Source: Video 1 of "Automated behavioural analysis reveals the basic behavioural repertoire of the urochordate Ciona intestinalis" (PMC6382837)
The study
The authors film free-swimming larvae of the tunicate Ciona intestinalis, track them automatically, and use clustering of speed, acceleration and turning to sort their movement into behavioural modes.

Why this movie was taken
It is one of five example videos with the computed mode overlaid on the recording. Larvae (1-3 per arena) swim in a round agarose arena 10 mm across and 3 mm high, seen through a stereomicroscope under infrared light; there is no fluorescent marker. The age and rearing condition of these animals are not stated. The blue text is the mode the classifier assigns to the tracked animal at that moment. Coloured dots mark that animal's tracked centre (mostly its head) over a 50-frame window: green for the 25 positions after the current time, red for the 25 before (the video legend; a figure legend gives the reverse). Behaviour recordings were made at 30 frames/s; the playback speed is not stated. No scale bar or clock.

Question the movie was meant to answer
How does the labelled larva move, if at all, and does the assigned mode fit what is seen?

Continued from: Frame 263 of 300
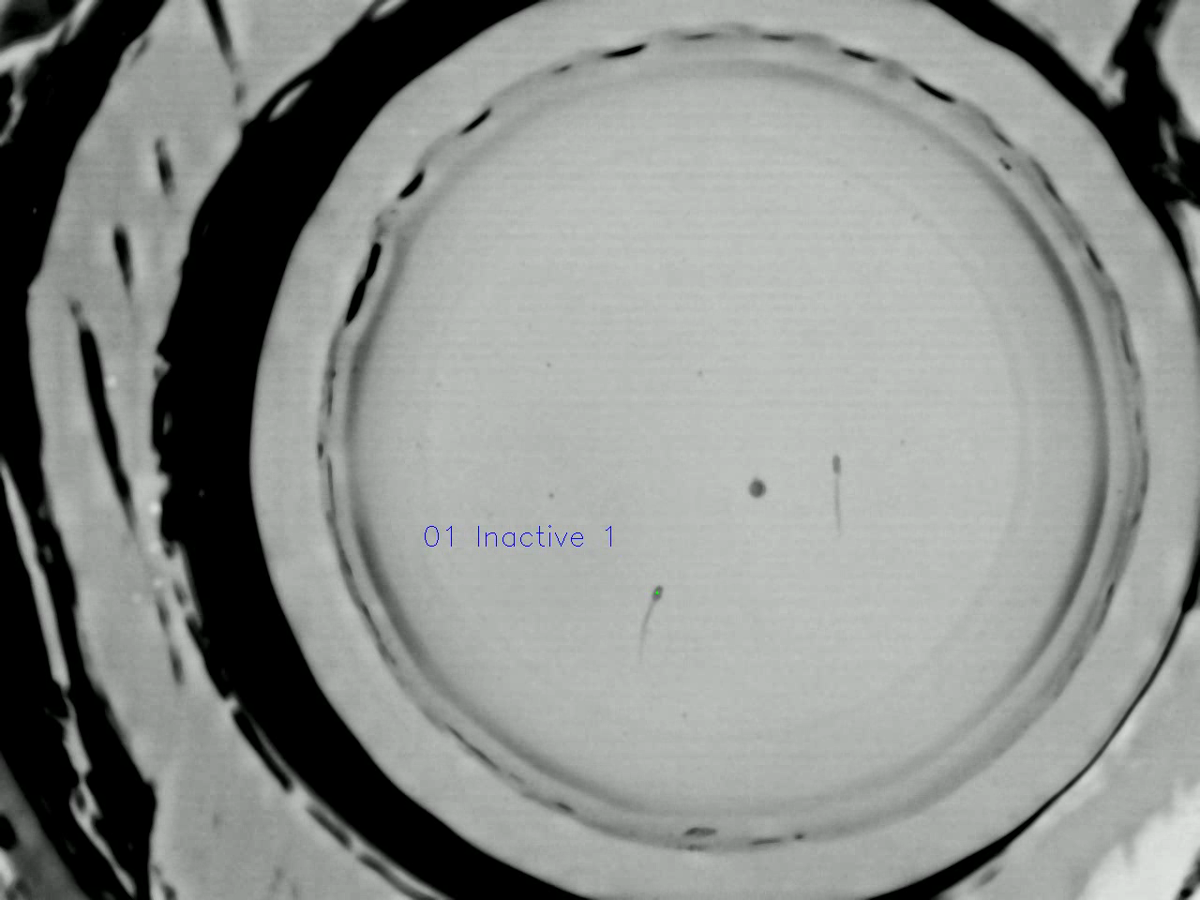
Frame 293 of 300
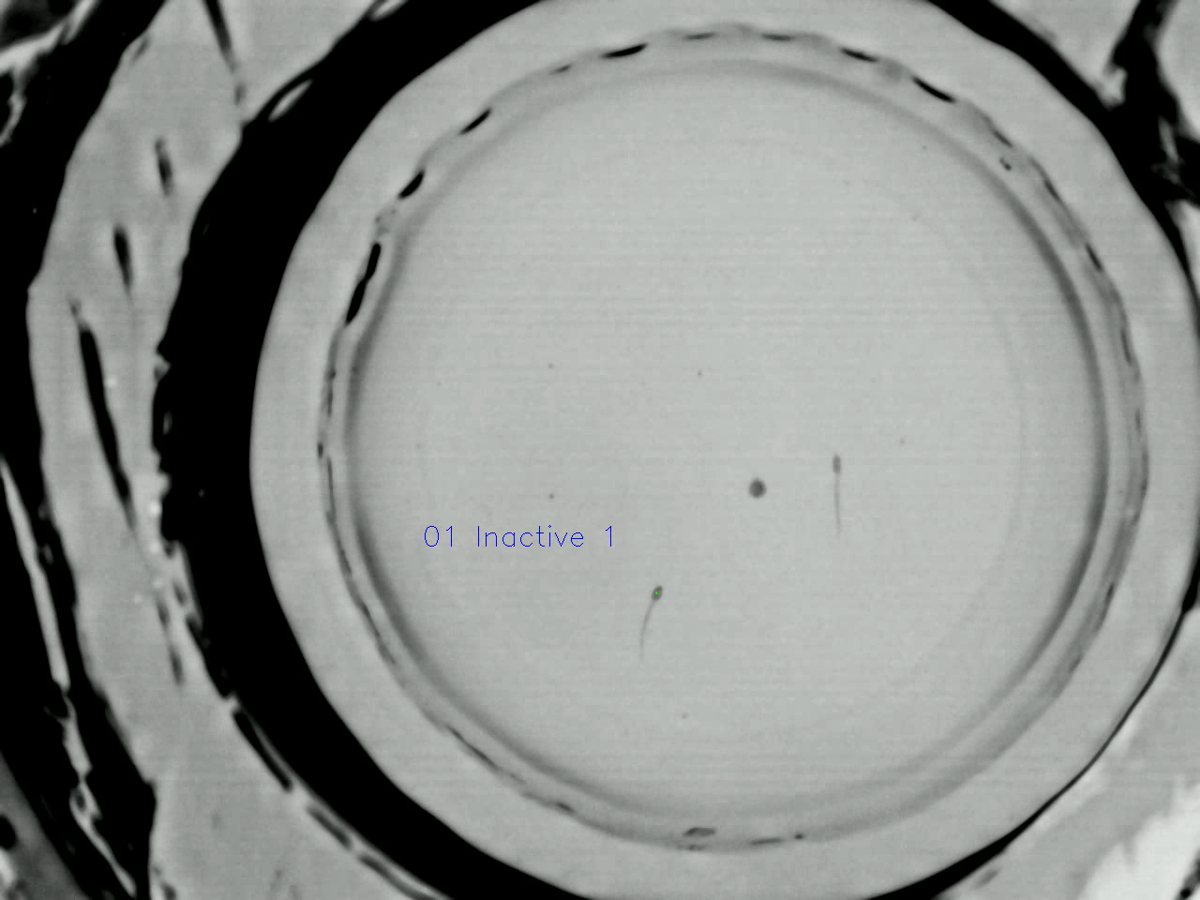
The tracked larva makes no swim stroke for another 1.0 s of recording (at 30 frames/s), bringing the observed pause to about 9.7 s. Its tail shows the same shallow curve in every recorded frame, and its trunk still creeps slowly sideways, by about 5 µm. The motor ganglion is therefore probably still not driving a swim bout.

The second larva also rests, turning by no more than about half a degree, but with a nearly straight tail, so the tracked animal's curve is not a posture shared by both; it could reflect individual tail shape, contact with the floor or slight one-sided muscle tone. The second larva's faint tail tip is again visible to about its earlier length, which supports fading contrast over twitching or regression. "Inactive" fits, but the movie does not show whether the larva is resting or unable to swim.

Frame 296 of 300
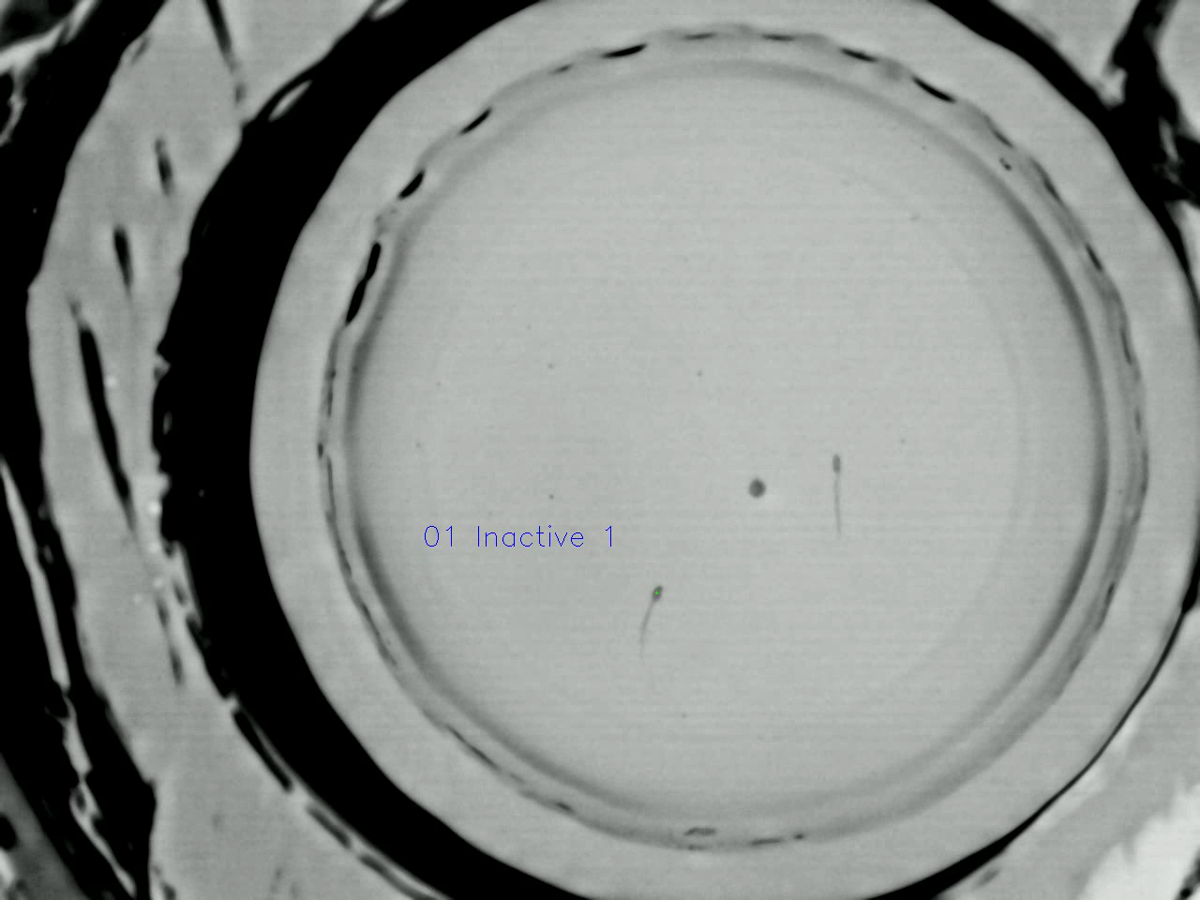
The tracked larva remains at rest over three more recording intervals, 0.1 s at 30 frames/s, bringing the observed pause to about 9.8 s. Its trunk keeps its place and heading, and its tail holds the same shallow curve in each consecutive frame. A swimming Ciona larva would typically complete about one tail beat or more in this time, so the motor ganglion is probably still not driving the tail muscle into a stroke. Silent motor neurons and activity too weak to bend the tail would look the same.

The second larva also holds its position and nearly straight tail. "Inactive" still fits the tracked animal, but this short stretch adds no evidence on whether it is resting freely, attached by its papillae or unable to swim.

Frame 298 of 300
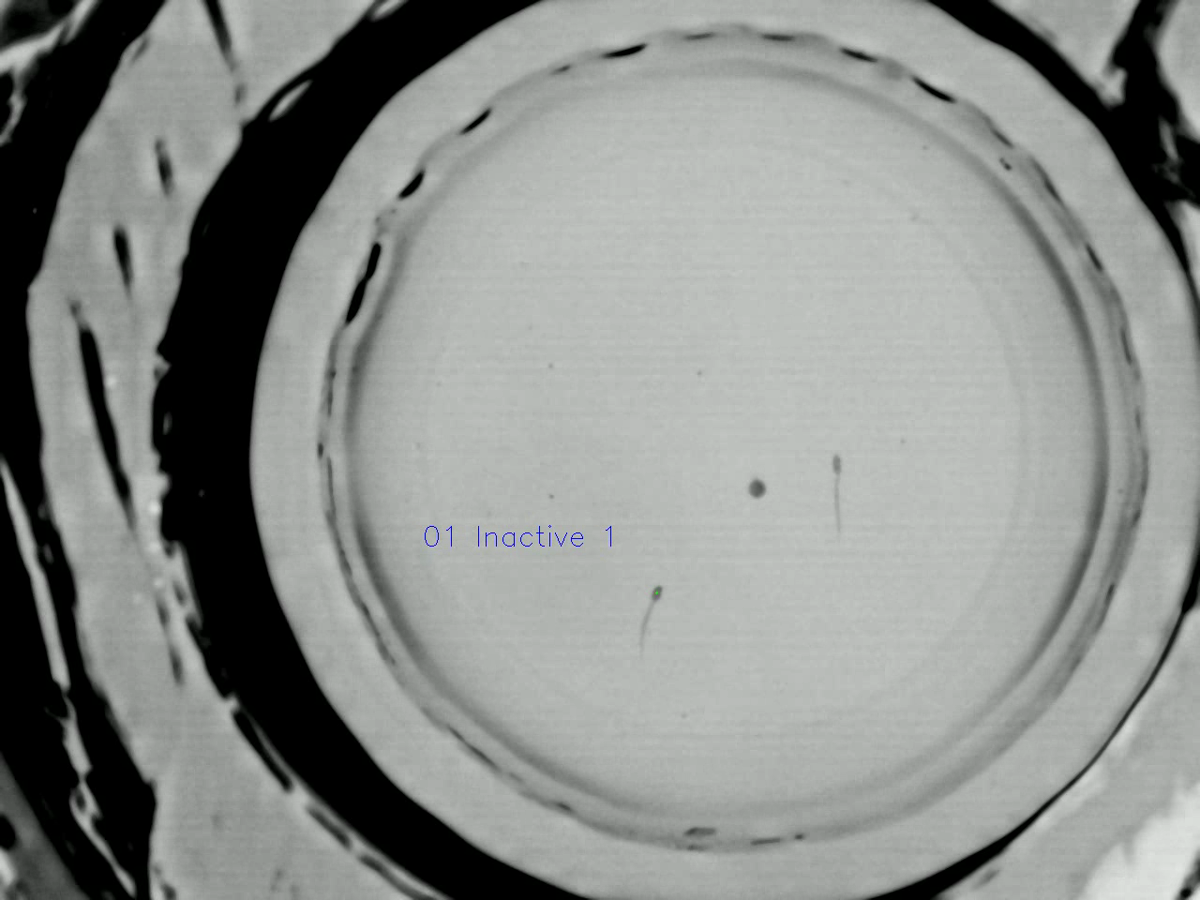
The tracked larva remains at rest over two more recording intervals, about 0.07 s at 30 frames/s, bringing the observed pause to about 9.9 s. Its trunk keeps its place and heading, and its tail holds the same shallow curve in each consecutive frame, so the motor ganglion is probably still not driving the tail muscle into a stroke. The tail tips of both larvae fade slightly, but no more than in earlier flicker, so this is not evidence of a twitch or regression.

The second larva also keeps its place and nearly straight tail. With the recording almost over, "Inactive" has fitted the tracked animal in every frame. The label describes its lack of swimming, not the cause: the slow creep of its trunk makes firm papillar attachment less likely, but without a swim bout or a test stimulus, rest and inability to swim remain unresolved.

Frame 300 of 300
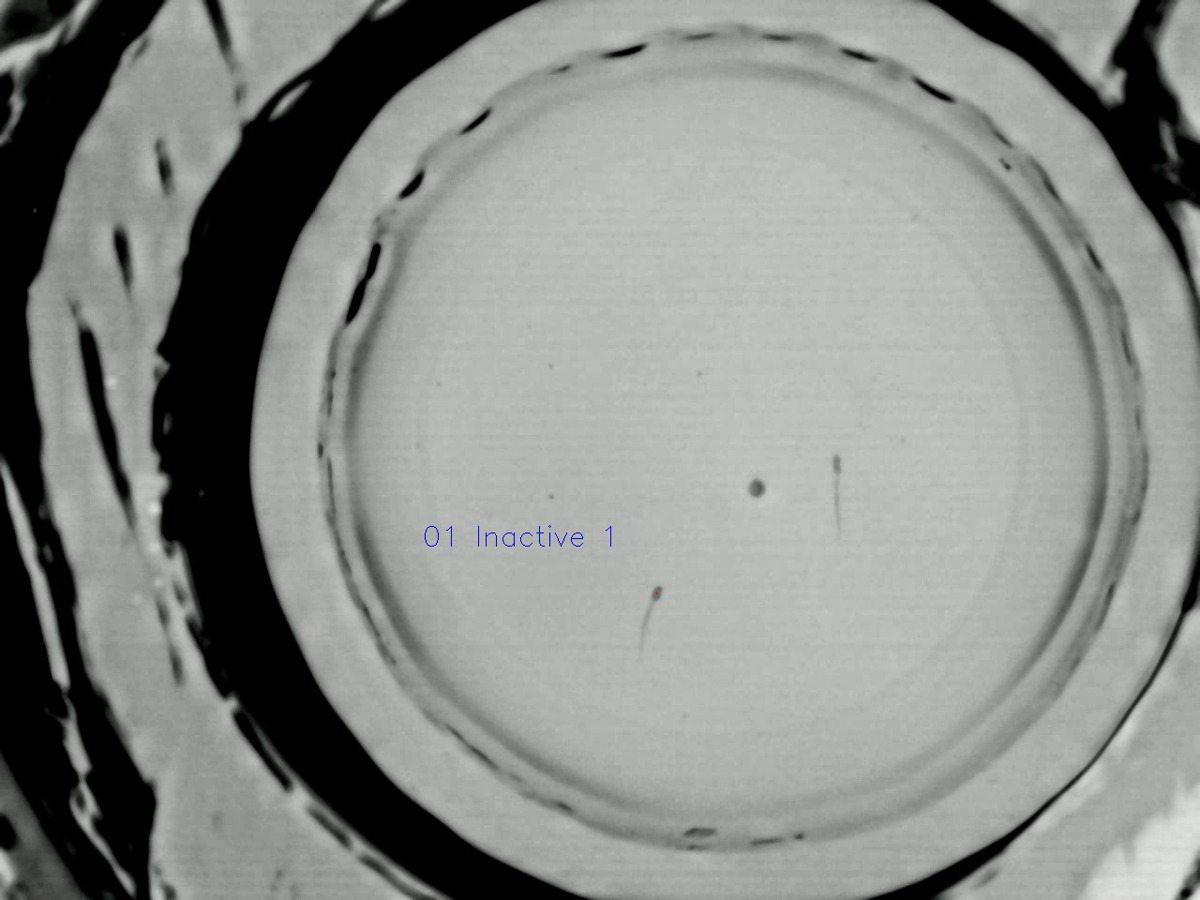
The tracked larva ends the recording at rest: over the last two recording intervals, about 0.07 s at 30 frames/s, its trunk keeps its place and heading and its tail keeps the same shallow curve. The motor ganglion is therefore probably still not driving the tail muscle into a stroke, and the observed pause totals about 10 s. The second larva is also still.

Only marks of past positions remain at the final frame, as expected if no later ones are left to draw; in earlier frames the other set lies on the side toward which the trunk creeps. Both observations support the first note's conditional reading that the opening marks showed upcoming positions. In all, the larva's trunk has slid only about 0.07 mm.

"Inactive" fits every frame: no tail flick, swim bout or swimming turn was seen, only a slow sideways creep with a swing of the tail by about 5°. The label describes behaviour, not neural state, so rest and inability to swim remain unresolved, while firm papillar attachment is less likely.

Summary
The Ciona larva swims when motor ganglion neurons drive muscle bands on the left and right of its tail in alternation, bending the notochord-stiffened tail. That circuit produced no visible swim bout here. From 0 to about 10 s (frames 1-300 at 30 frames/s), the tracked larva kept a shallow tail curve, with no beat or flick in any recorded frame.

The quiet animals nevertheless moved very slowly. The tracked trunk crept sideways, across its own axis, by about 0.07 mm in 10 s (6-7% of body length), at about 9 µm/s in the first half and 5-6 µm/s in the second. Its tail end hardly moved sideways, so the tail swung by about 5°. The second larva rotated by about 8-10°, mostly by 7.5 s (frame 225), pivoting near its middle with its tail nearly straight throughout. Several specks stayed fixed while others drifted, in different directions, by 0.1-0.25 mm. Slow passive drift therefore probably acted on both larvae, which were suspended or only loosely in contact with the floor.

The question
The tracked larva does not swim: it holds its posture and creeps at roughly 7 µm/s. A larva labelled mainly as medium active swimming in another example video of the study travels at about 0.6-0.9 mm/s (if played at 30 frames/s), around a hundred times faster, and the study's twitching larva shows repeated tail movements that are absent here. "Inactive" fits throughout. A twitch confined to the faint tail tip, or smaller than a few micrometres, could still be missed. The movie does not show why the larva is inactive. Rest is plausible: under far-red light, which Ciona larvae hardly sense, spontaneous swims are mostly short tail flicks with few sustained swims [PMC6499539], and infrared light should be similar. The creep makes firm papillar attachment to the fixed floor less likely, as does the quiet tail, because attached Ciona keep beating the tail [PMC12176390]. Resting and being unable to swim remain unresolved. The movie also cannot test how the classifier separates this mode from others.

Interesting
First, the second larva rotates without strokes, the front of its trunk and its tail end each shifting about 0.08 mm to opposite sides. This argues against papillae anchoring it to the floor. I am confident of the rotation, less of its cause: slow flow, settling or weak muscle activity. Side-view filming with tracer beads would help.

Second, the two larvae turn in opposite senses as seen from above, one speck moves about three times as far as the tracked trunk, and the round body hardly moves. Flow may vary with place and depth, or some objects may touch the floor. I am confident of the creep, but not of its source. Comparing paralysed or fixed larvae in the same arena would separate passive drift from swimming.

Third, the tracked larva keeps its tail curve unchanged while its body swings, and the second larva turns with almost no bending. This nearly rigid motion fits passive bodies better than muscle activity, but the curve itself could be fixed tail shape or steady one-sided muscle tone. Muscle calcium imaging, or relaxing the muscle pharmacologically, would test tone; a light-dimming stimulus would test whether either larva can swim.

